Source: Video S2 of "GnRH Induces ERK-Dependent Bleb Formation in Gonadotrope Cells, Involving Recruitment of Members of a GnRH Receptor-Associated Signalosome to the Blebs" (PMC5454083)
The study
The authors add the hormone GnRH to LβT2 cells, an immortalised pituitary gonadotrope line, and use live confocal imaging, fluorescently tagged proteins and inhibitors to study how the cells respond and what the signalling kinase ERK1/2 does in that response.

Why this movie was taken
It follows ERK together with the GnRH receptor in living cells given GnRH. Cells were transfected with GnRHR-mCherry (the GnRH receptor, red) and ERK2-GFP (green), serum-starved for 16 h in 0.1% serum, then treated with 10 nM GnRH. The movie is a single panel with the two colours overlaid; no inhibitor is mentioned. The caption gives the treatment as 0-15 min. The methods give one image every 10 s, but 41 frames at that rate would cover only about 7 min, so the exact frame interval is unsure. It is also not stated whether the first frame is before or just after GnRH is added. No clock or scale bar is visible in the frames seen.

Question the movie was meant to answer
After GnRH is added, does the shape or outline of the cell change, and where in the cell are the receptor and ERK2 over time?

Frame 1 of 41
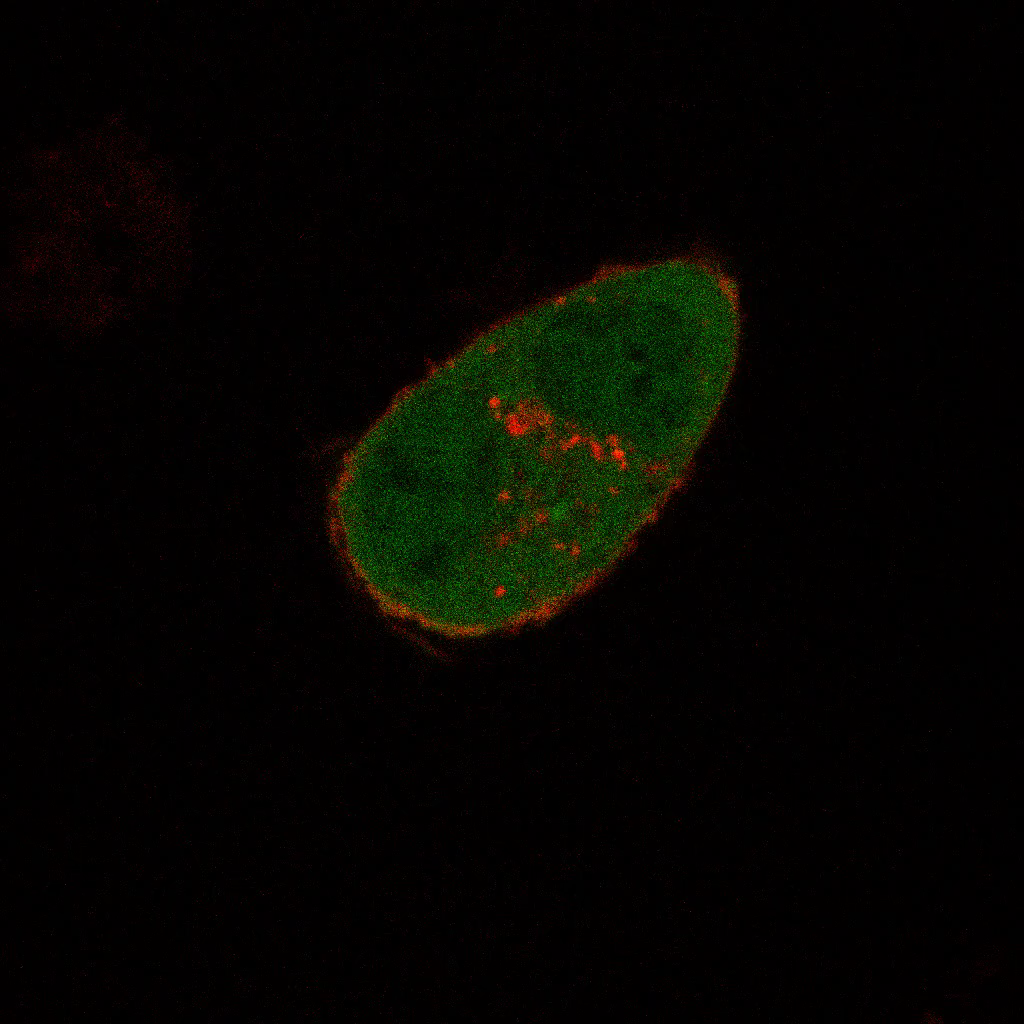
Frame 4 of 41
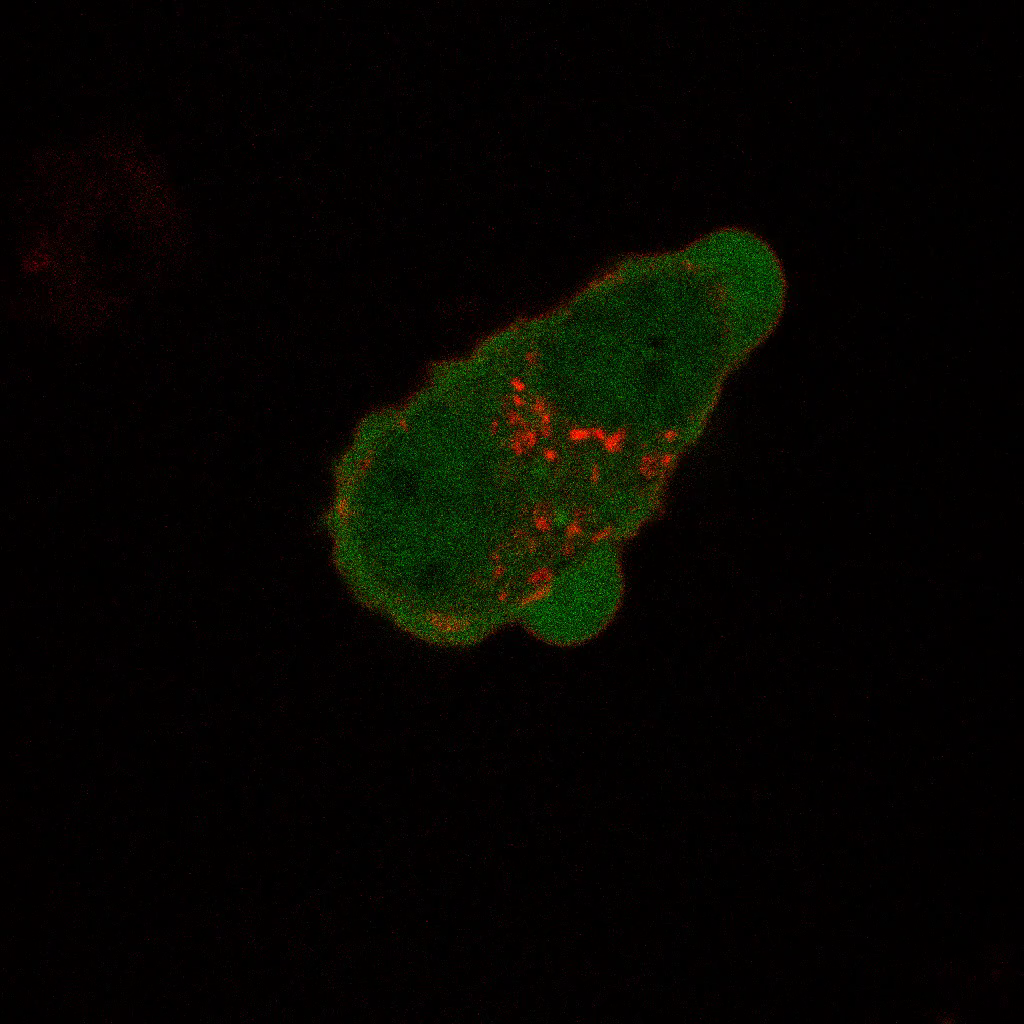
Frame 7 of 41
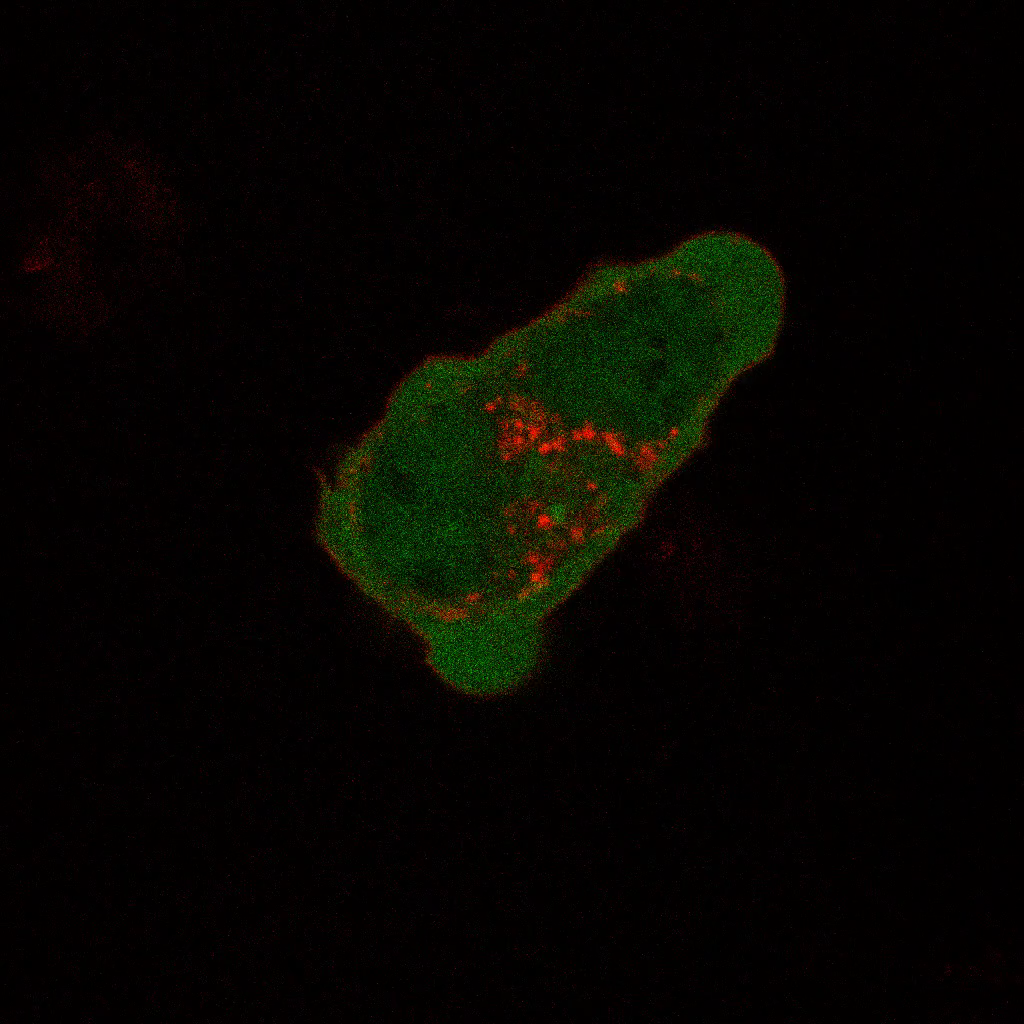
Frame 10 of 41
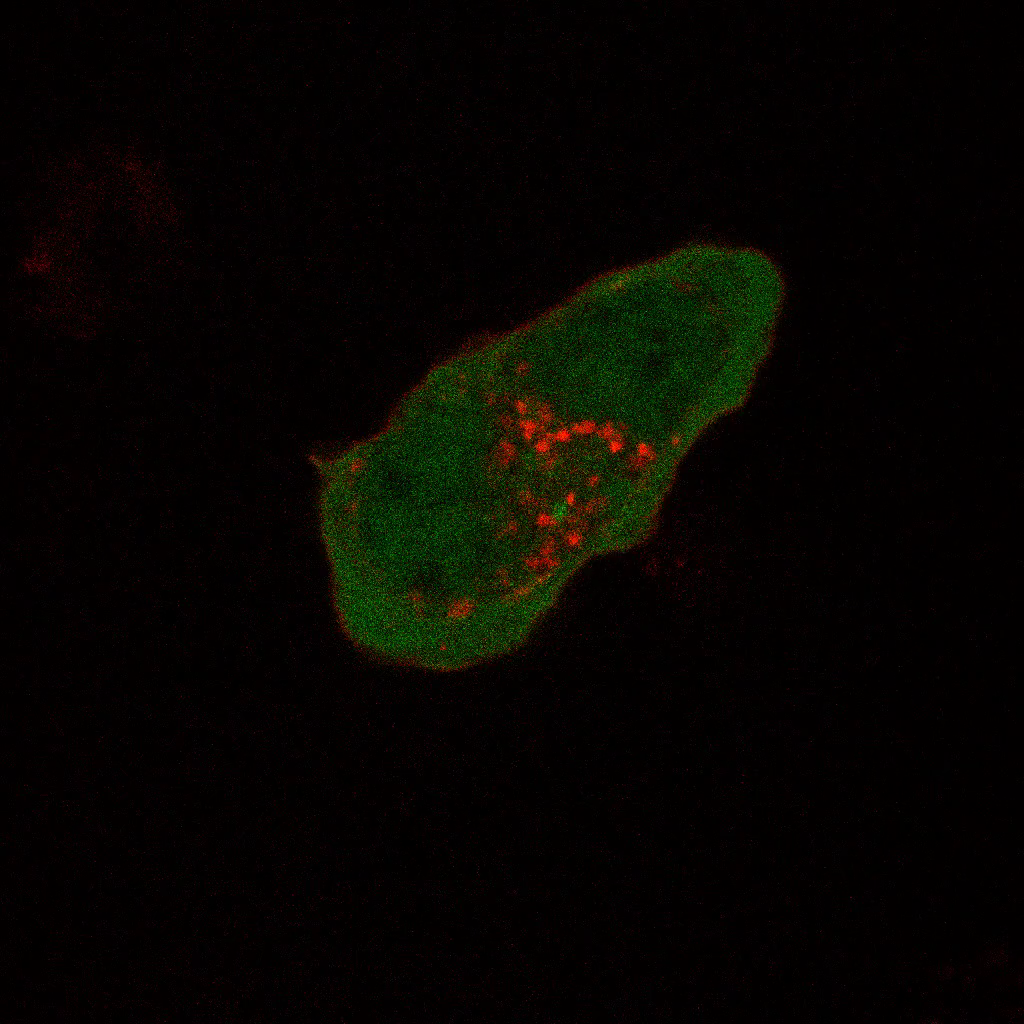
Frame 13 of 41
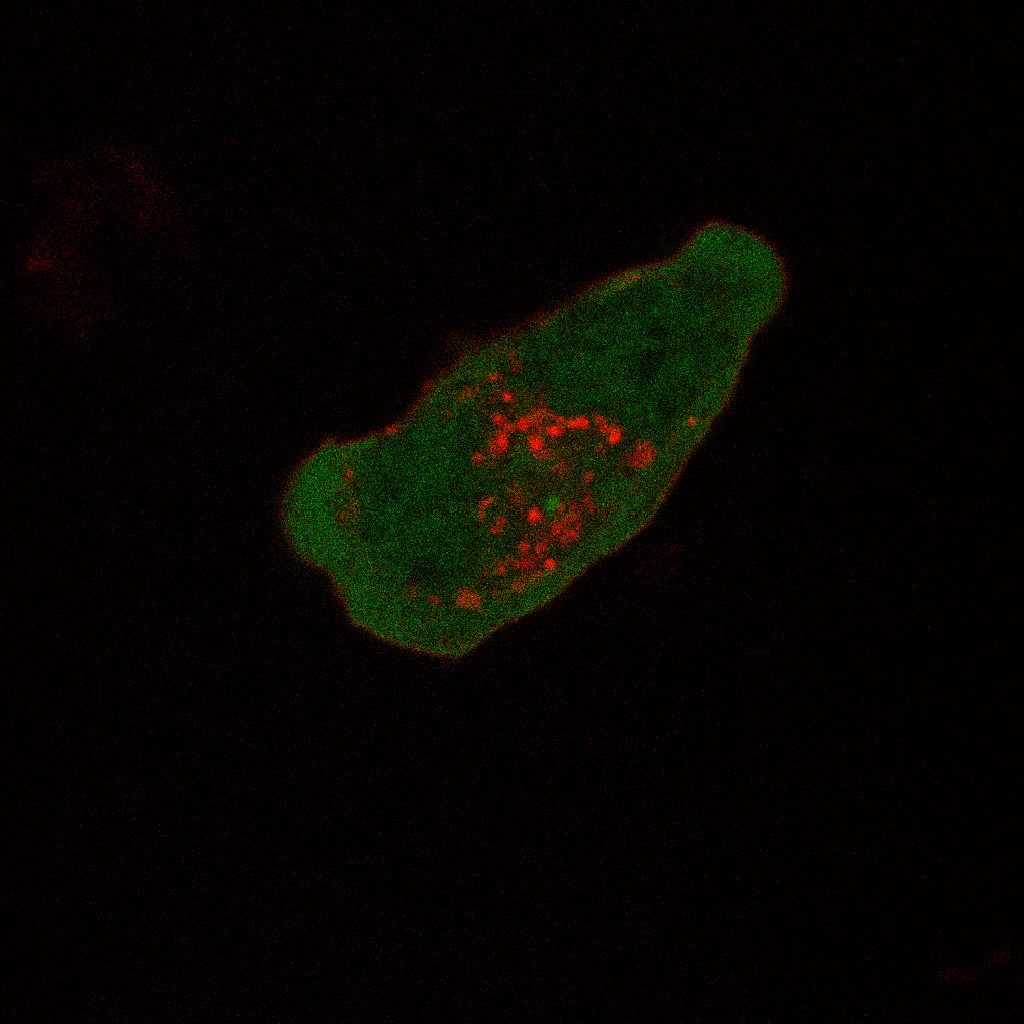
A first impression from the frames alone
One stretch of receptor-rich edge seems to condense into a round body and move toward the central clusters. Seen: a thickened GnRHR-mCherry band lies along this edge in frames 2-3 and stays as a band at the bleb base in frames 4-7. By frames 9-10 it is a compact, soft-edged body. It then shifts a little each frame toward the central clusters and becomes hard to separate from them by frames 15-17. The notes report no inward receptor stream, and the summary leaves uptake open. This is a single candidate route for surface membrane going inside. Inference: retraction of a bleb over old cortex may trap folded, receptor-bearing membrane that is then internalised in bulk, rather than by classical clathrin uptake. Cell movement, or a pre-existing vesicle lying beneath the edge, could look the same.

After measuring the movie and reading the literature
One receptor-rich strip rounds up and drifts inward
At one place in one hormone-treated pituitary cell, a receptor-rich strip stays put while the cell outline swells past it, then shortens into a blob about a micrometre wide and drifts over about four minutes into the pool of internal receptor spots, but whether it came from the cell surface is untested.

Whether this body is internalised surface receptor could not be tested: there is no surface-only label, z-stack, endosome marker or matched no-GnRH movie. What can be checked is the sequence at one site in one cell.

At the lower pole a bright receptor layer sits just inside the outline in frame 1. By frame 3 the outline has moved out by about 15 pixels and the layer has not followed. A fixed belt on the starting edge shows the same retention in only two adjacent wedges of ten, which are this single site. The layer then shortens from 44 to 21 pixels by frame 12, with a temporary lengthening when a separate punctum joins it. Local red falls about 17% meanwhile. By frame 18 it has moved 59 pixels, closing on the central clusters, although the focus and clusters also shifted part of the way. At the inferred scale and interval it is a body about a micrometre wide moving under a micrometre a minute. After frame 14 material merges and splits, so its final identity is unclear. The pixel observation therefore stands, for one body.

The explanation offered for it fares less well. The band is already separate in frame 3, before the bleb that covers it in frame 7, so a retracting bleb did not fold it in. Nor is leaving receptor behind a general result of blebbing here. In 36 overlapping outline-advance patches, red on the old outline fell in 34 and usually ended near lumen level: the receptor rim mostly travels out with the membrane. That agrees with the paper's statement that receptor decorates the blebs.

Two readings remain close. Either early swelling left an invaginated patch of surface membrane behind, about 45%, or receptor vesicles or endoplasmic reticulum already lay beneath the membrane and were exposed when it moved, about 35%. Thin filopodia vanish between frames 1 and 2, exactly when the rim dims, so a focus change weakens the surface-origin argument. Fig 1B shows receptor on an old outline in another cell, but Fig 5E shows a receptor-lined bleb with no obvious receptor layer at its base.

The text and figures opened do not comment on the body. The nearest paper, on sub-bleb invaginations, already reports membrane protein collecting at bleb bases and occasionally entering the cytoplasm. What remains new is a single unproven example with a hormone receptor as cargo. A surface-only pulse label with z-stacks would decide between the readings.

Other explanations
A) Vesicles or ER already just beneath the membrane, exposed as the outline moves out: about 35%. For: most human GnRH receptor is intracellular (PMC3021717); blebs normally carry the rim with them, so what stays may never have been surface; a faint red line follows the nuclear border; frame 1 gap too small to resolve. Against: one unresolved bright peak in frame 1, with rim dimming as the layer appears, though that dimming may be focus.
B) Oblique fold or groove still open outside throughout: about 15%. For: single plane, possible focus change. Against: compact and 44-45 px from the outline in frames 11-13, which one plane cannot settle.
C) A different central punctum replaces a dispersing band: about 5% before frame 13, higher after 14.
D) Whole-cell drift, repeated frames or clipping: rejected. Fiducials do not share the motion, frame differences are 3.0-5.1.

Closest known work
Nearest, opened: PMC13213987. Sub-bleb invaginations form at bleb bases during expansion, take in Caveolin-1 and Piezo1 but not PODXL or PD-L1, usually vanish on retraction, and occasionally fragment and enter the cytoplasm. Same: labelled membrane protein lying inward near a bleb base, possible internalisation. Different: here the band predates the local bleb, persists for minutes, rounds up and drifts inward, and the cargo is a GPCR. What is left as new is one unproven example with this cargo.
PMC3021717 (opened; review): type I GnRH receptor internalisation is slow, and its means are unknown beyond not needing phosphorylation, arrestin or dynamin. Same receptor, no blebs.
PMC5595155 (opened; review): GnRH remodels actin in gonadotropes; no bleb uptake in passages returned.
PMC3009604 (abstract only): bleb-associated macropinocytosis in virus entry. PMC12699424 (abstract only): bleb membrane detaches from a cortex that is then degraded.

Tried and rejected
My wider reading, that bleb expansion routinely strands receptor on the old outline, failed the patch test: red fell in 34 of 36, while the same belt idea detected the known band. Retraction as the cause failed on order. ERK2-GFP enrichment disappeared against flanking cytosol. Total-red conservation is unusable. Phase correlation failed on a software argument and was replaced by fiducials. The nuclear-step measure was too noisy.

